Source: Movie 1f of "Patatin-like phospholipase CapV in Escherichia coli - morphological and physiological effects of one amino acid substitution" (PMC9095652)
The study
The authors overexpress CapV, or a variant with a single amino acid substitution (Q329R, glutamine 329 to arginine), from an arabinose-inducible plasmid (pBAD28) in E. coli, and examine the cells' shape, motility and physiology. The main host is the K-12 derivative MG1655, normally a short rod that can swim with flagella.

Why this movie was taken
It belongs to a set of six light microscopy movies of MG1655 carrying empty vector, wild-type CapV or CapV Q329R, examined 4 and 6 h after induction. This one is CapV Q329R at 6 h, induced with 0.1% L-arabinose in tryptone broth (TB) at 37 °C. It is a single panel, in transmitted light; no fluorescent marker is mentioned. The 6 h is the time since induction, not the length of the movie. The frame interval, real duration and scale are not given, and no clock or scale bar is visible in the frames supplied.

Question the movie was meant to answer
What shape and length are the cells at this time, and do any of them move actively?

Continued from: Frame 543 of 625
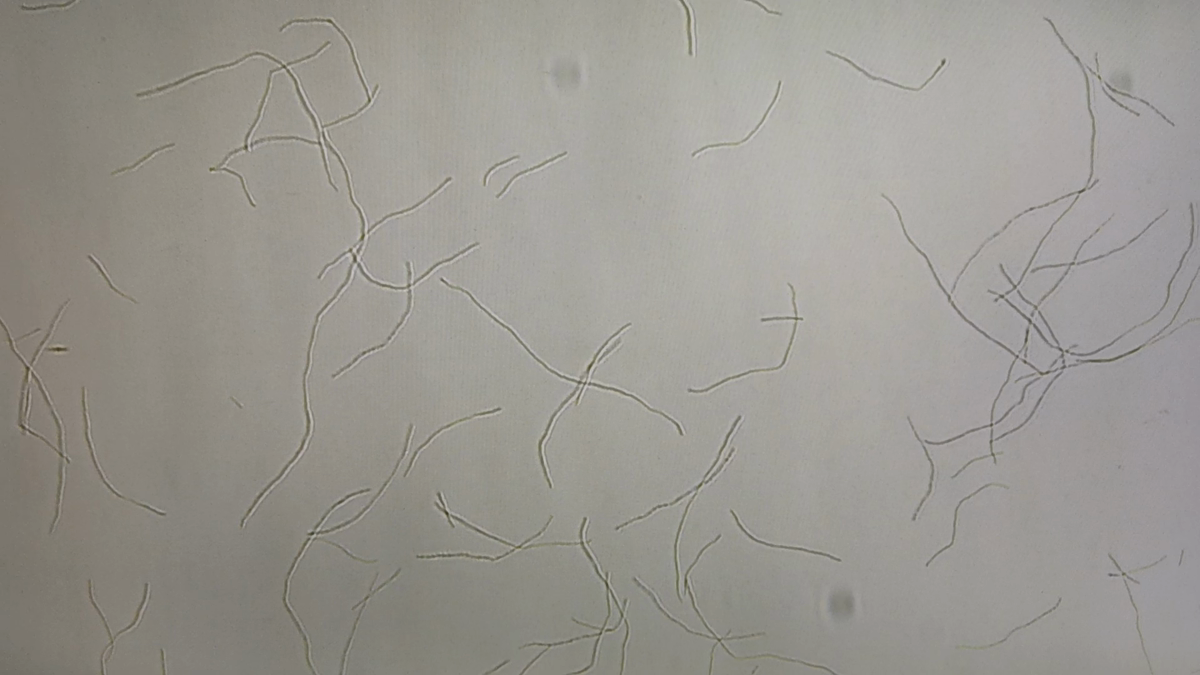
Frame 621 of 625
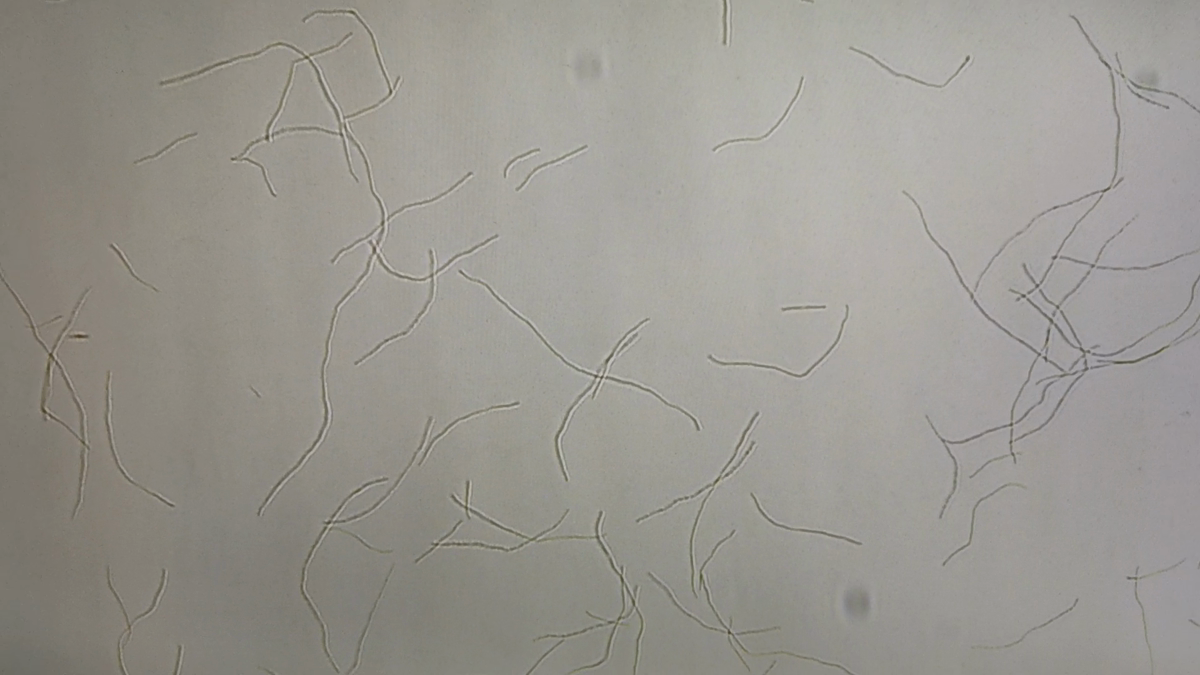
Flagellar thrust, still unresolved itself, is probably what keeps both swimming and turning going up to the end of the movie. The short lower-right cell leaves its crossing, swims on and passes out of view toward the lower right, rolling about every ten frames. Its heading swings back counterclockwise by about 15 degrees, against its earlier turning, so contact with the filaments it crossed, or a change in its thrust, can outweigh any steady circling. The straight central cell has gone out of view at the lower edge. The short filament near that edge advances up and right by about one body length and crosses the end of a stationary filament without dragging it along, still curving very slightly counterclockwise.

The bent filament turns only about another 25 degrees clockwise, less than over the previous interval, and its arm clears a short cell that barely moves. In the tangle, a filament pivots clockwise by about 20 degrees around a nearly fixed end, probably tethered by contact. A small cell left of its lower-centre neighbours rocks almost in place.

So these CapV Q329R cells are mostly long filaments, and a minority, mainly shorter ones, still appear actively motile. I see no clear division or lysis.

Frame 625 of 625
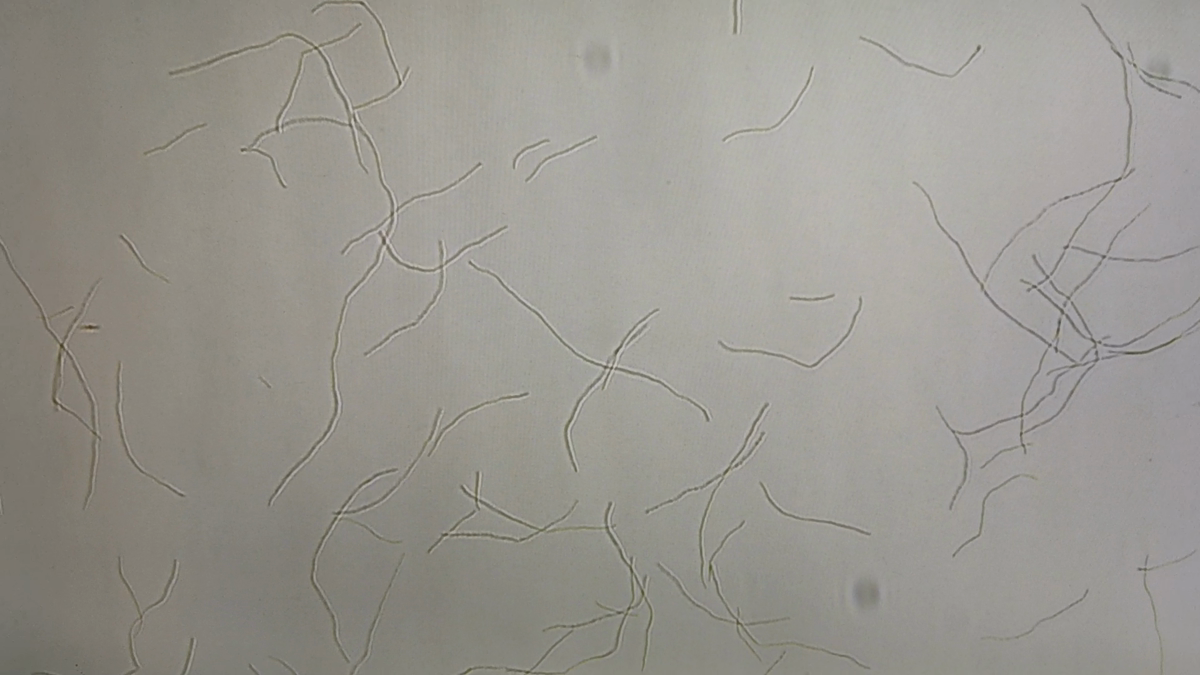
The cells keep their form and arrangement over these last few frames, an interval too short for their swimming to carry most of them measurably. Nearly all the filaments shift together, so this reflects movement of the view rather than flagellar thrust. The bent filament right of centre may turn a degree or two further clockwise, in line with its earlier rotation but close to the limit of what can be measured. The short cell above it and the crossings in the right-hand tangle hold their relative positions. This brief stillness does not show that motility has stopped, because the earlier displacements built up over many more frames.

The movie ends with narrow, mostly very long, intact CapV Q329R cells. I see no division or lysis, so division is probably still blocked, though without a vector control here the cause rests on the study's comparison.

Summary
*E. coli* normally couples elongation to FtsZ-driven division, which yields short, flagellated rods. These CapV Q329R cells are already mostly long filaments at frame 1. Their even, narrow width suggests that rod-shaped growth continued after induction while division failed. No clear division, lysis or measurable elongation occurs through frame 625, so the filamentation itself preceded the movie.

Some cells, mainly the shorter ones, swim. By frame 55 a straight filament slides off its neighbours. By frame 211 two cells have crossed the same very long stationary filament in opposite directions, and at frames 239 to 277 two short cells swim through each other. The swimmers roll: their slight curve flips side to side about every 7 to 15 frames, while curved stationary cells keep theirs. A bent filament right of centre turns roughly 260 degrees clockwise with little net travel. The longest cells mostly stay put, probably through drag, contact or entanglement, while some long ones slide back and forth and pivot. Real durations are unknown.

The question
The movie answers shape clearly and motility fairly well. Most cells are narrow, gently curved or kinked filaments, many times longer than wide, with a shorter minority (frames 1 to 625). Some look beaded, so unseparated chains are not excluded. A minority move actively: opposite courses, crossings and body rolling cannot come from shared flow or the drifting view, although flagella are not resolved and no non-motile control is shown. In the companion 6 h movies, vector cells are short rods. Wild-type CapV cells are also filaments, but shorter, and more of them move. If magnification is the same, typical lengths are about three rod lengths for wild type and four for Q329R, with the longest tenth beyond about 7 and 15; overlaps and gaps make these rough. The Q329R movie at 4 h shows short rods. Filamentation therefore follows CapV expression, appears between 4 and 6 h for Q329R, and is stronger with Q329R than with wild type at 6 h.

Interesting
First, swimmers only about four rod lengths long still roll and travel, and one short cell beside the bent filament rolls slowly and irregularly (frames 195 to 455) while barely moving. Rolling is clear; that flagella drive it is a strong inference. Being stuck, or having few or opposed flagella, could explain the immobile roller. Flagellar staining with faster imaging, and a *motA* mutant, would test this.

Second, turning sense is mixed. The straight cell curves clockwise by roughly 115 degrees (frames 1 to 483), and the bent filament turns the same way, as expected near a solid wall, where *E. coli* circles clockwise (PMC4438609). But a lower-edge swimmer curves about 30 degrees counterclockwise (frames 401 to 621), the short cell beside the bent filament turns about 45 degrees counterclockwise by frame 387, and filaments in the tangle and the upper left change direction. My confidence in surface circling is therefore low to moderate. Focusing on the opposite chamber wall should reverse the sense if it is right.

Third, the bent filament keeps its included angle near 110 degrees while turning (frames 1, 211, 309, 543 and 621). Its kink may be built into the wall, or mark an unfinished division site. I am fairly sure of the constancy, unsure of the cause. Fluorescent D-amino acids, a membrane dye and FtsZ-GFP would test this.

